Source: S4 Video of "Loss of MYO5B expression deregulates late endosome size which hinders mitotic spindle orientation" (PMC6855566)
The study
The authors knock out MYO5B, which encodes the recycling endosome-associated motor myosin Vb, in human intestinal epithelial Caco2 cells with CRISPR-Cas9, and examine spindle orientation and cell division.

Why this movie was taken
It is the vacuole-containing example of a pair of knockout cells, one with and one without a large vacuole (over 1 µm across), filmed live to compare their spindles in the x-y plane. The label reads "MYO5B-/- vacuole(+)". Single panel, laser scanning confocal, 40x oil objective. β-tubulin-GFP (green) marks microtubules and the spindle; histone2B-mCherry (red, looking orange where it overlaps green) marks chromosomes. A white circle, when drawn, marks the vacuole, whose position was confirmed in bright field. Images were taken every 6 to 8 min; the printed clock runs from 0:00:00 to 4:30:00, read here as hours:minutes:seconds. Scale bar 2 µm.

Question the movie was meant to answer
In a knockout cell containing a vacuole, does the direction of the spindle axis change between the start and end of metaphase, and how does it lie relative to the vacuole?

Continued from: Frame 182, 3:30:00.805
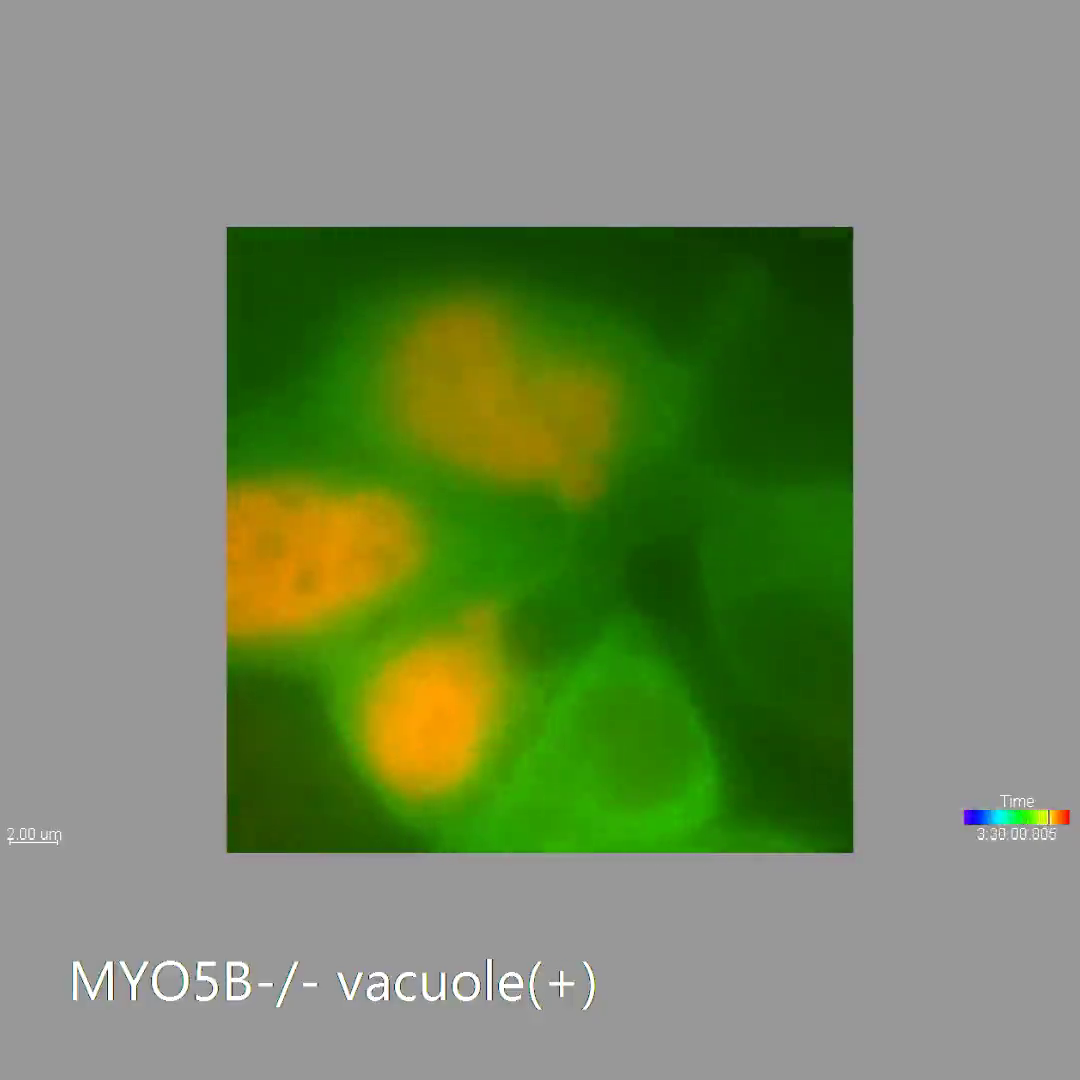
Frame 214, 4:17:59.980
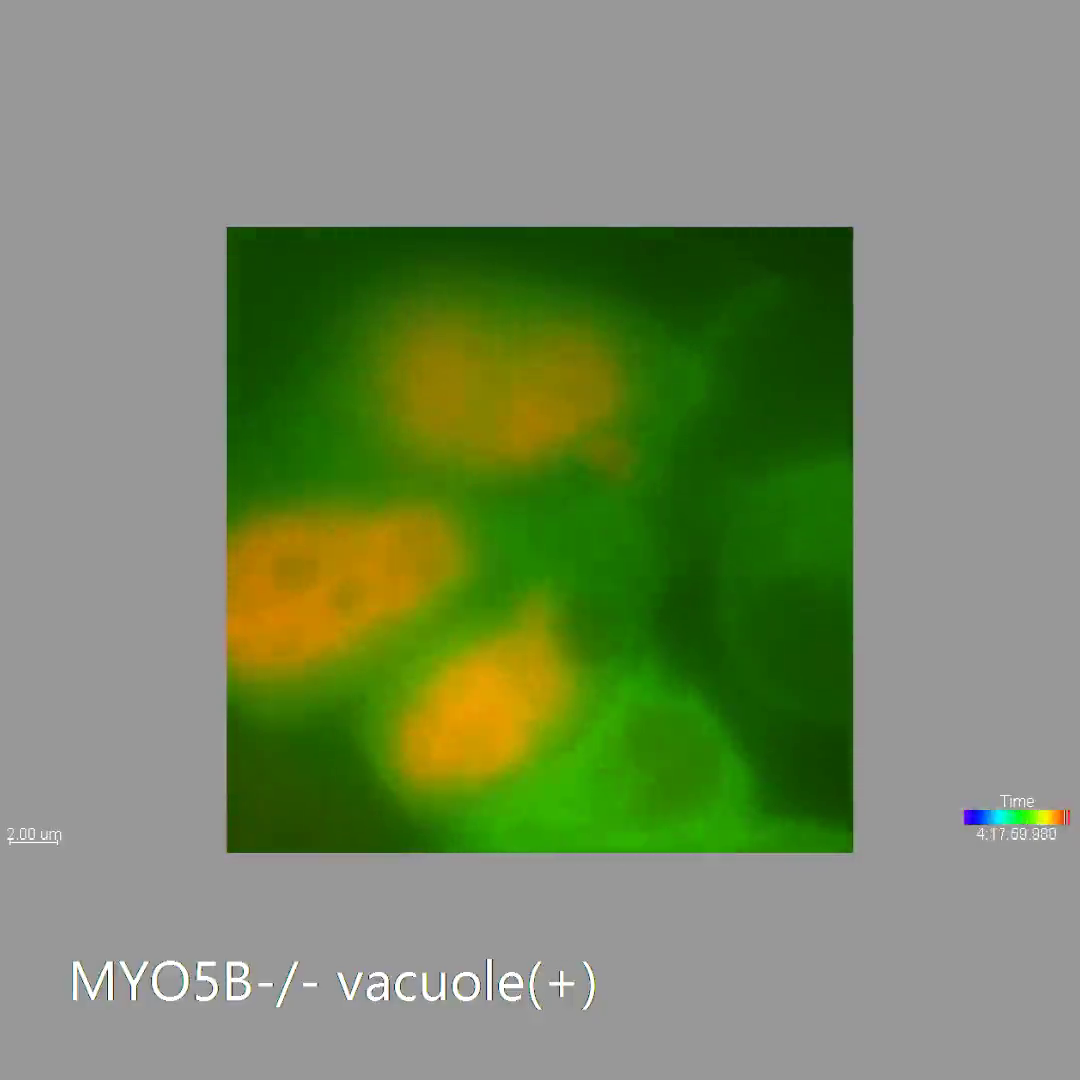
The daughters settle as separate interphase nuclei, but each keeps a scar that probably dates from anaphase. The nub on the larger nucleus rounds up by about 3:48 and sits beyond a narrow neck; by 4:18 it looks nearly detached and dim. It could be a bleb or a forming micronucleus, enclosing chromatin from the anaphase strand, though a thin link could be unresolved. The compact nucleus keeps its pointed tip while it lengthens and broadens, and it dims slightly, fitting continued decondensation and growth. In other cells, tension from a persistent bridge can misshape nuclei or yield micronuclei [PMC4718638].

Both the tubulin thread and the faint histone2B signal along it fade out from about 3:42, so the bridge may have broken or been cut, or left focus; abscission is possible but not shown. The nuclei stop separating, staying about 13 µm apart, while the compact nucleus and its lower neighbour shift by about 2 µm, probably through cell crowding.

The vacuole probably persists. A round, tubulin-poor compartment stays beside the tip at close to 3 µm, moves with the compact nucleus and remains distinct from the darker gap between cells. Its slightly weaker contrast near 4:12–4:18 probably reflects focus rather than loss.

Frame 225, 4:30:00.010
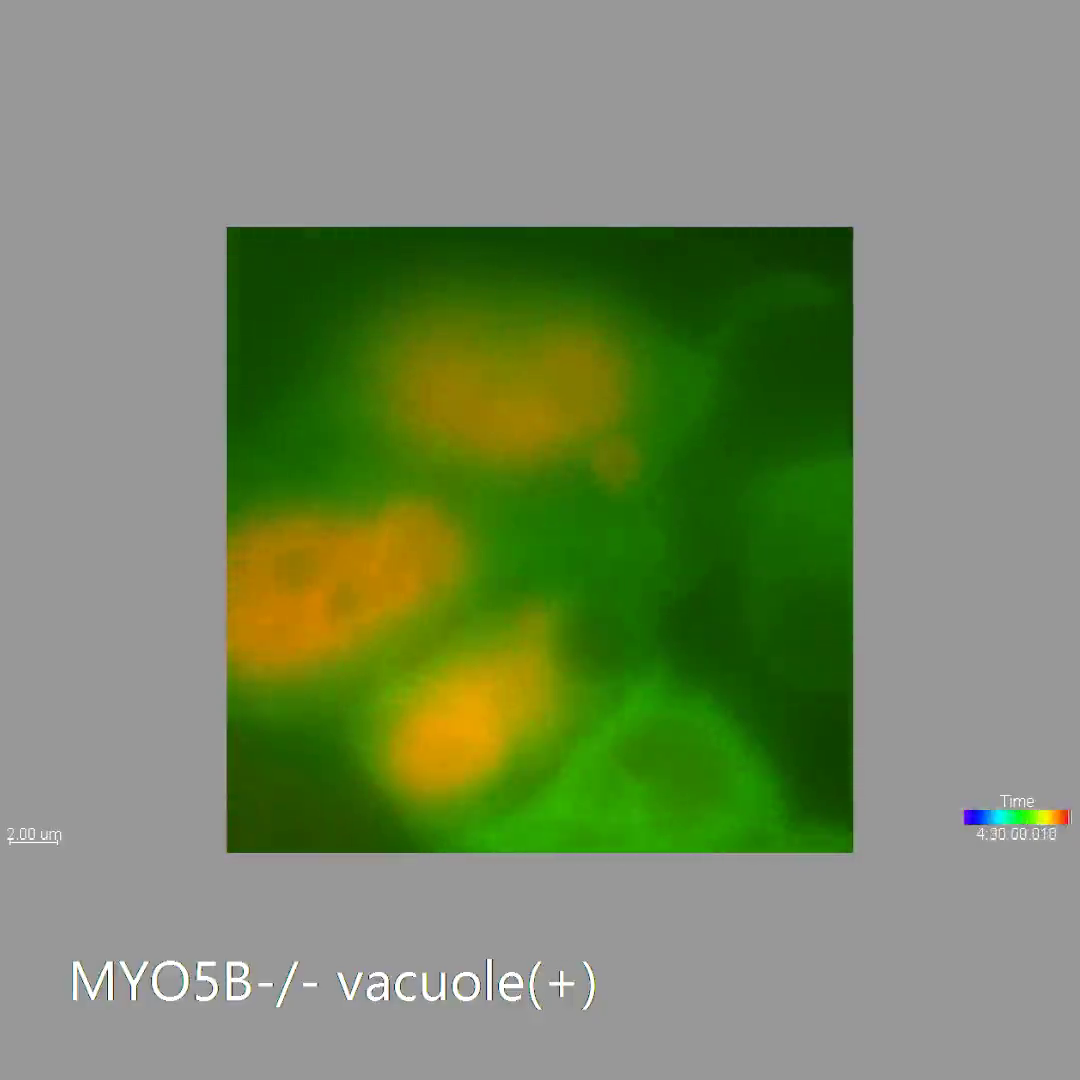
The chromatin nub on the larger daughter's nucleus now looks like a micronucleus. By 4:24 it is a smooth, round histone2B body, roughly 1.7 µm across, just outside the nuclear edge, and it stays so at 4:30. This favours a separately enclosed chromatin fragment over a bleb, although a thin or out-of-focus link remains possible. Its origin in the anaphase strand is likely but not traced continuously.

The main nucleus smooths its outline further. Its sister dims toward the tip while its opposite end stays bright, probably through tilt or defocus rather than uneven decondensation. That bright end shifts about 1 µm away from the larger nucleus, and the lower neighbour's margin rounds, fitting continued crowding.

The probable vacuole is still there at the end: a round, tubulin-poor compartment about 3 µm across lies beside the compact nucleus's tip, clear at 4:24 and 4:30 though uncircled. It has therefore probably outlasted mitosis by more than two hours within one daughter. The movie shows one metaphase axis swinging widely, with a net turn of roughly 40° from 1:18, but leaves its relation to the vacuole, and the cause, unproven.

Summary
A mitotic spindle sets where daughters lie: microtubules align the chromosomes, while cortical dynein, as known from other cells, pulls astral microtubules to steer the axis. Myosin Vb normally serves recycling endosomes; this Caco2 cell lacks it. A vacuole about 3 µm across, circled from 0:30 to 0:48, pressed against its interphase nucleus. Chromatin condensed by 1:00, and the envelope had probably broken down by 1:06, leaving chromosomes in a C around one tubulin mass. A bipolar spindle was in plane by 1:12, with a compact metaphase plate by 1:18. After a slight turn the other way, spindle and plate swung together by about 60° by 1:36, held to 1:42, then swung back just over 20° by 1:54. By 2:00 the sister chromatids had separated near the 1:54 axis, joined by a thin histone strand. Nuclei had re-formed by 2:18. A matching round compartment was visible beside the compact daughter nucleus from 2:06, was circled from about 2:24 and was still visible at 4:30. The daughters moved about 13 µm apart, linked until about 3:36 by a fine thread, and by 4:24 the larger nucleus had an apparent micronucleus beside it.

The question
Partly. The axis clearly changes: between 1:18 and 1:54 it turns by roughly 40° net (about 25–30° if counted from the first bipolar spindle at 1:12), after a larger swing near 1:36. Both markers turn together while neighbouring nuclei barely move, although whole-cell rotation or tilt in depth could contribute. The spindle's position relative to the vacuole is not answered, because the vacuole is neither circled nor resolved during metaphase. At 1:18 the nearer pole pointed some 30–45° away from its last seen side, and the main swing carried that pole farther from there. When a matching compartment is seen again at 2:06, it too has shifted in the sense of the net turn, so cell rotation may have carried both. In the study's vacuole-free companion movie the plate turned more modestly, by about 15–25° net, without a large swing. One cell of each kind cannot show that the vacuole causes the turn.

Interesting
1. A histone strand joins the anaphase masses at 2:00; later a very faint histone signal follows the thread between the daughters, one nucleus keeps a pointed tip and the other gains a round body. This could be a chromatin bridge that ends in a micronucleus, as bridges can in other cells [PMC4718638]. I am fairly confident of the strand, moderately of the link. Z-stacks with lamin and centromere markers, compared with wild-type Caco2 cells, would test it.

2. The spindle changes direction twice before anaphase. Its cortical anchoring may be weak, it may be searching for a cue, or the whole cell may turn. I am confident of the reversals in projection, less so of the small first one, and not of their cause. Faster 3D imaging with labelled poles, cortex, LGN or NuMA, plus myosin Vb rescue, could separate these.

3. The vacuole probably survives mitosis and passes to one daughter, whose nucleus stays brighter and more compact. I am fairly confident that the compartment persists to the end beside that nucleus. Inheritance might affect nuclear recovery, but focus could explain the brightness; my confidence in that is low. A vacuole-membrane marker and integrated 3D histone intensity in many sister pairs would test it.

